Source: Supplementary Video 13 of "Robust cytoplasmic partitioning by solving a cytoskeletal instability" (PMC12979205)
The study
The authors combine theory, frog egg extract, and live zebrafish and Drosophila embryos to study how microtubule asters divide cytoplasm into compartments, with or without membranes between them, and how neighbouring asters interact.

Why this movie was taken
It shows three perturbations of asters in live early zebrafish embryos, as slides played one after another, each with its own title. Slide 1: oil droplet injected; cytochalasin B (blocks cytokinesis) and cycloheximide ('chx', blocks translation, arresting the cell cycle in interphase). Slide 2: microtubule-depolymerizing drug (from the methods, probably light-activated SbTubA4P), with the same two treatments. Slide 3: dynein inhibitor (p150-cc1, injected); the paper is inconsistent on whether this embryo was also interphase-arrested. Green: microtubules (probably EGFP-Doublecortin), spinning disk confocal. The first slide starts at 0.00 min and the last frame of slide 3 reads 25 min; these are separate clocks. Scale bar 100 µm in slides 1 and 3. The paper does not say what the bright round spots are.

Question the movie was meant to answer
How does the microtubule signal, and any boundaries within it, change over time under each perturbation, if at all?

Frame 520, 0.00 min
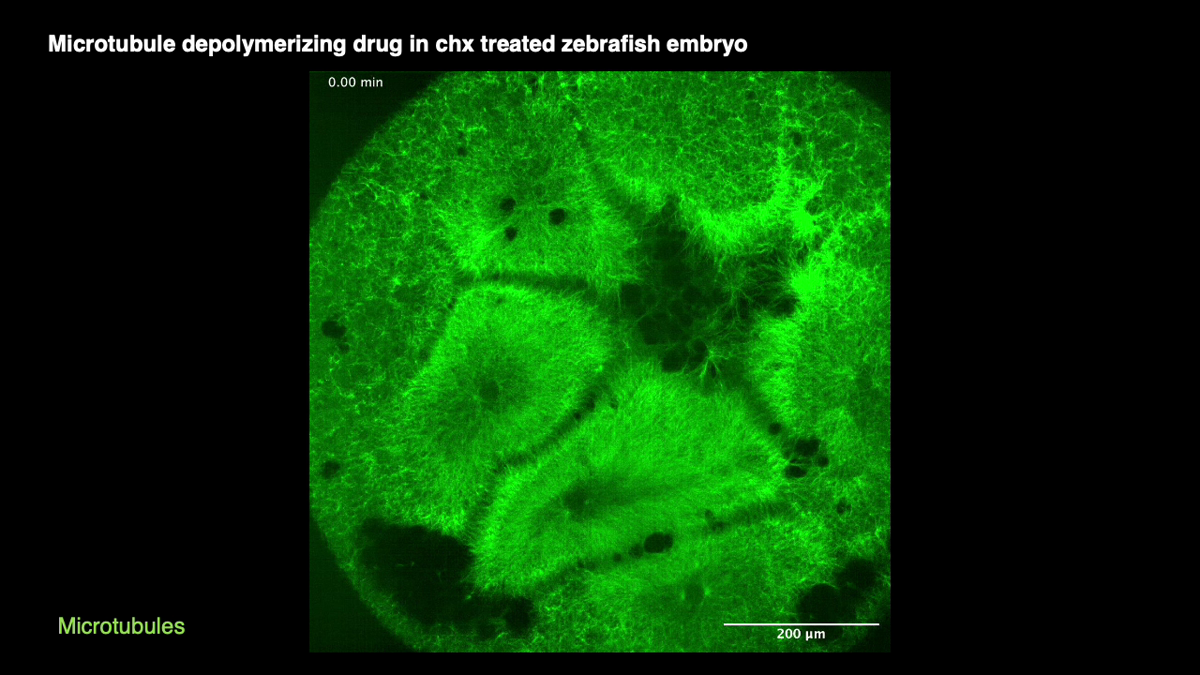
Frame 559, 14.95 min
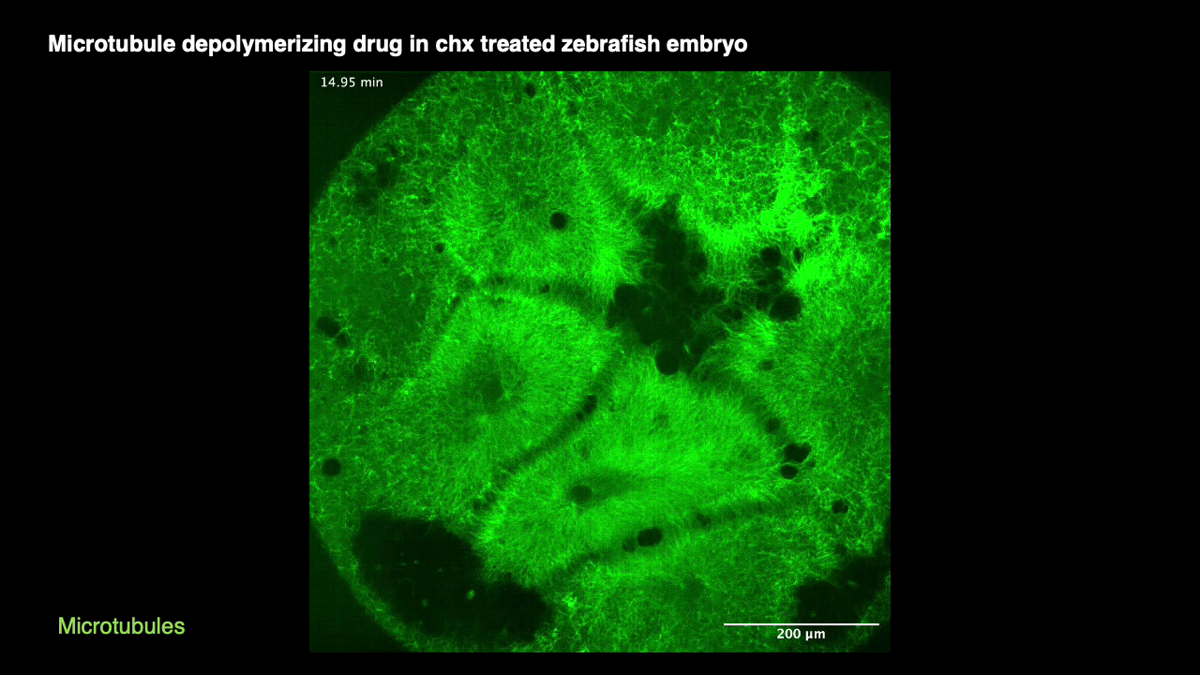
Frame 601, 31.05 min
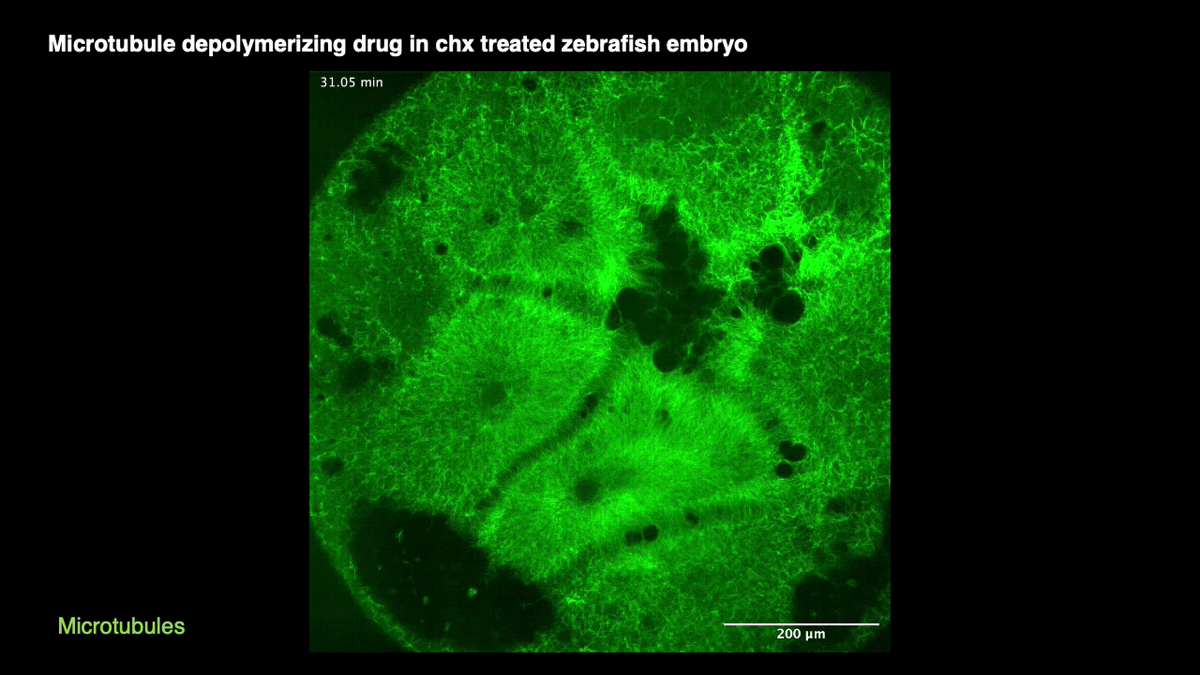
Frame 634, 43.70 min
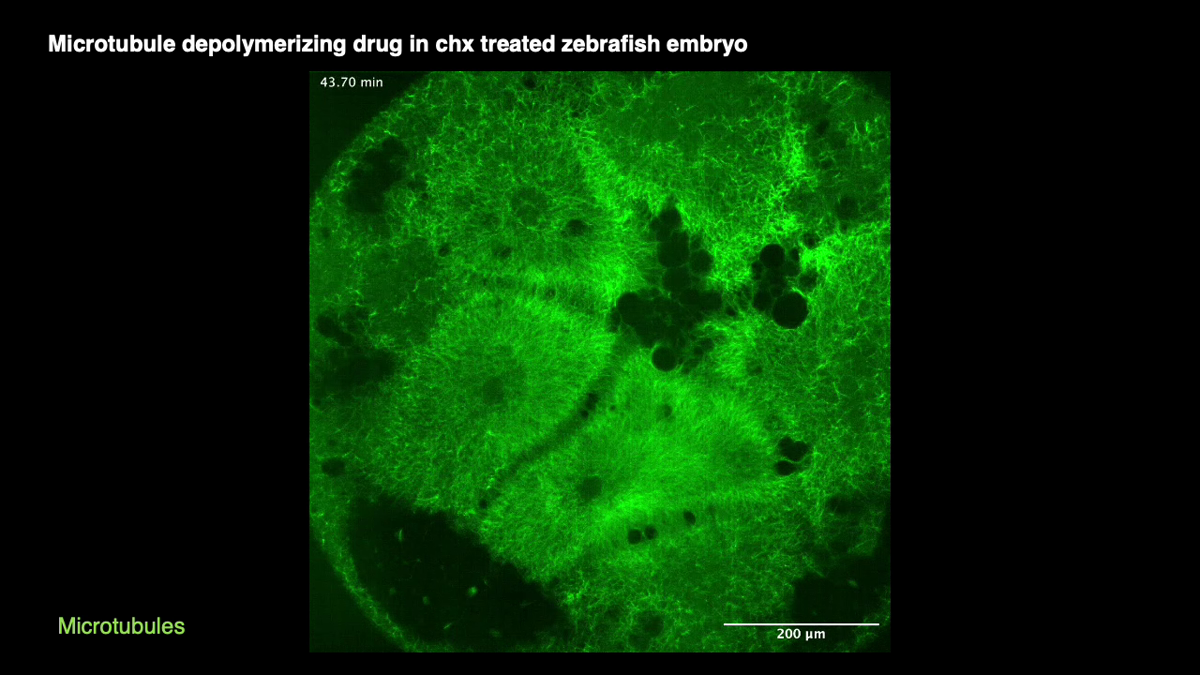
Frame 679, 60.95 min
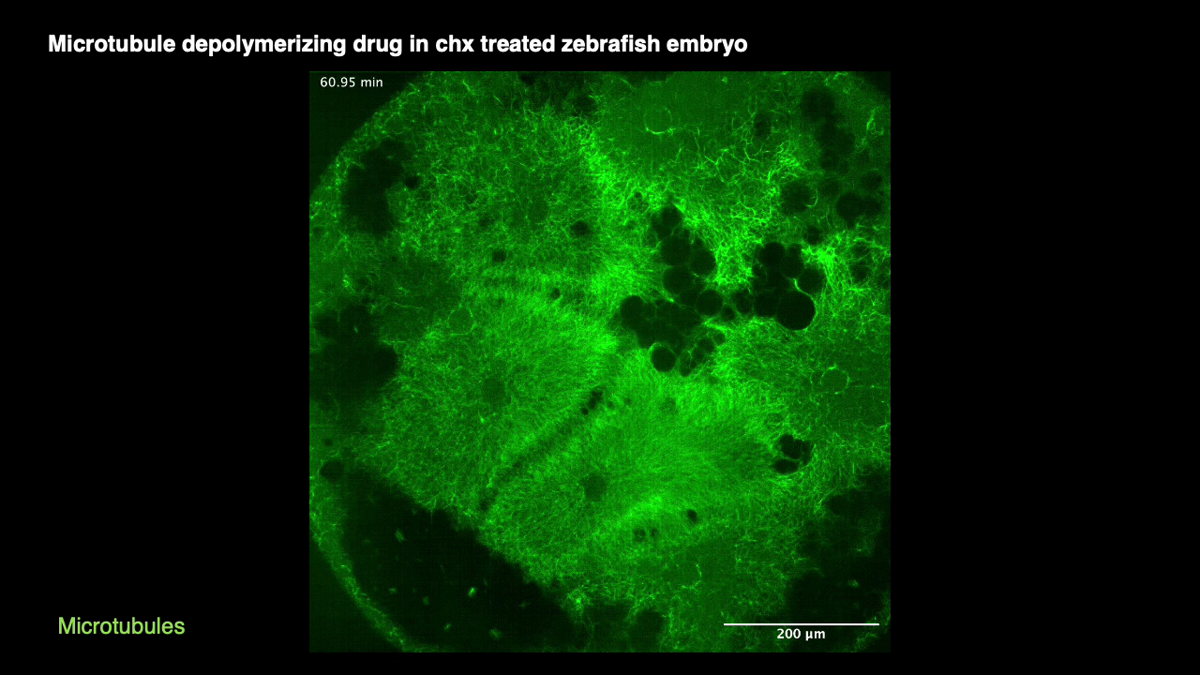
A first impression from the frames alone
Aster boundaries fail in opposite spatial orders: from the ends inward in one embryo, from the centre outward in the other. Frames: in the drug embryo the band between the central asters is bridged first near the marginal void and at the inclusion cluster, while the middle stays dark until about 78 min. In the dynein-inhibited embryo the gap directly between the centres fills by about 10 min and only the outer ends stay microtubule-poor. Inference: failure may start at different weak points. In close, young pairs it may start head-on, where microtubules arrive densest. In old, well-spaced pairs it may start at the ends, where arrays are sparse or open onto other territories. Centre spacing (about 200 µm versus about 100 µm) could matter as much as the perturbation.

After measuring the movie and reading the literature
Aster borders fill unevenly, without two opposite rules
In one drug-treated fish embryo the dark borders between microtubule asters fill piece by piece, clearly from both ends in only 1 of 3 borders measured, while in one dynein-inhibited embryo the gap closes from the middle outward, in the order in which the growing asters reach each place.

The rule proposed by the first reader, that spaced aster borders fail from the ends and close ones from the centre, could not be tested properly: there is one embryo per treatment, in one plane, and spacing, stage and drug change together. The one replicate test available, several borders inside the same embryo, went against it.

Without membranes, a dark, microtubule-poor band separates neighbouring asters. I straightened each band and followed its darkness relative to its flanks. Strips inside an aster give a floor near 0.10, with a 95th percentile of 0.24, so half-depth times are approximate.

In the drug-treated embryo, 1 of 3 bands closes clearly from its ends: the bottom one, at 25-34 min at the ends and 50-56 min further in. Its middle holds droplets and cannot be ordered. The upper band sweeps from one side, 40 to 68-88 min. The central band, the one named, is nearly uniform: stretches away from the main droplets halve at 72-95 min and the cluster end at 75-84 min; its void end is overlapped by the void and its last dark spots are droplets. The likely cause is the state of neighbouring cytoplasm, where peripheral asters thin and voids grow; that is inferred, not measured.

In the dynein-inhibited embryo the axial gap does fill first, reaching the floor by about 10 min. But at the start the outer stretches are cytoplasm that neither aster has reached. At four positions along one arm, microtubules reach the flanks at 1, 6, 8 and 10 min and the mid-line at 5, 10, 14 and 16 min. Order of filling follows order of arrival: asters meeting, not a finished border breaking. Arrival is not everything, because the lag varies and the outermost wedge is still open at 25 min.

One sister pair in Video 12, arrested without dynein inhibitor, looks mid-first, but its middle begins near the floor, so it hints at proximity without showing it.

The source paper plots single profiles across borders for these embryos, draws a breach starting between centres in simulation, links dynein inhibition to closer centres, and told reviewers that profiles do not change over 80 µm along a border. I found no statement of order along a border.

What remains is small: one mature border that closed progressively inward. It needs more embryos, z-stacks and along-border kymographs before it says anything about weak points.

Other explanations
1. Geometry rule (close pairs fail head-on, spaced pairs at the ends). For: the bottom band; the Video 12 pair by eye. Against: 1 of 3 bands only; spacing, stage, drug and age all differ between the slides. Untested as a rule. About 15%.
2. Dynein inhibition itself makes failure centre-first. For: authors say it brings centres into close proximity. Against: the Video 12 pair without inhibitor looks mid-first, weakly. About 5%.
3. Focus, bleaching or void/droplet artefact explains all. For: the void end and droplets contaminate the central band; slide 3 far field falls from 113 to about 61; single plane. Against: the depth is a ratio to local flanks; the bottom-band order holds at three settings. About 10%; focus cannot be excluded.

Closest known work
Nearest opened: PMC12979205 (source): same embryos and same loss of borders, with a centre-first breach drawn in simulation. What is left as new: the order along the border in 3 bands of one embryo, 1 clearly ends-in. PMC5207775 (opened by keyword only, no passage matched; abstract seen): asters expand as travelling waves, from which first contact on the axis follows by inference; no border failure. PMC7759381 (not opened, abstract only): forces separating sister asters in frog cytoplasm; no failure order. PMC10627822 (not opened, abstract only): dynein-dependent spacing of asters in worm embryos; spacing, not borders.

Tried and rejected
The first central-band kymograph read as ends-first, but droplets and the void drive much of it. One parameter sweep returned nothing, replaced by a check. Slide 3's 50% threshold gave no order; only 70% is used. Its line search also catches bright-spot edges, so axial depths after 10 min are floor values, and its upper-left arm was not timed. The floor was measured in slide 2 only, not in slide 3 or Video 12. Results against my reading: non-constant lag and an open outer wedge in slide 3; the steady ends-in order of the bottom band, which a spacing rule would also predict; the mid-first look of the Video 12 pair. The first reader's about 100 µm spacing in slide 3 was not confirmed at the start, where the bright bodies lie much closer. Slide 1 and the Video 12 32-cell band were viewed but not ordered.

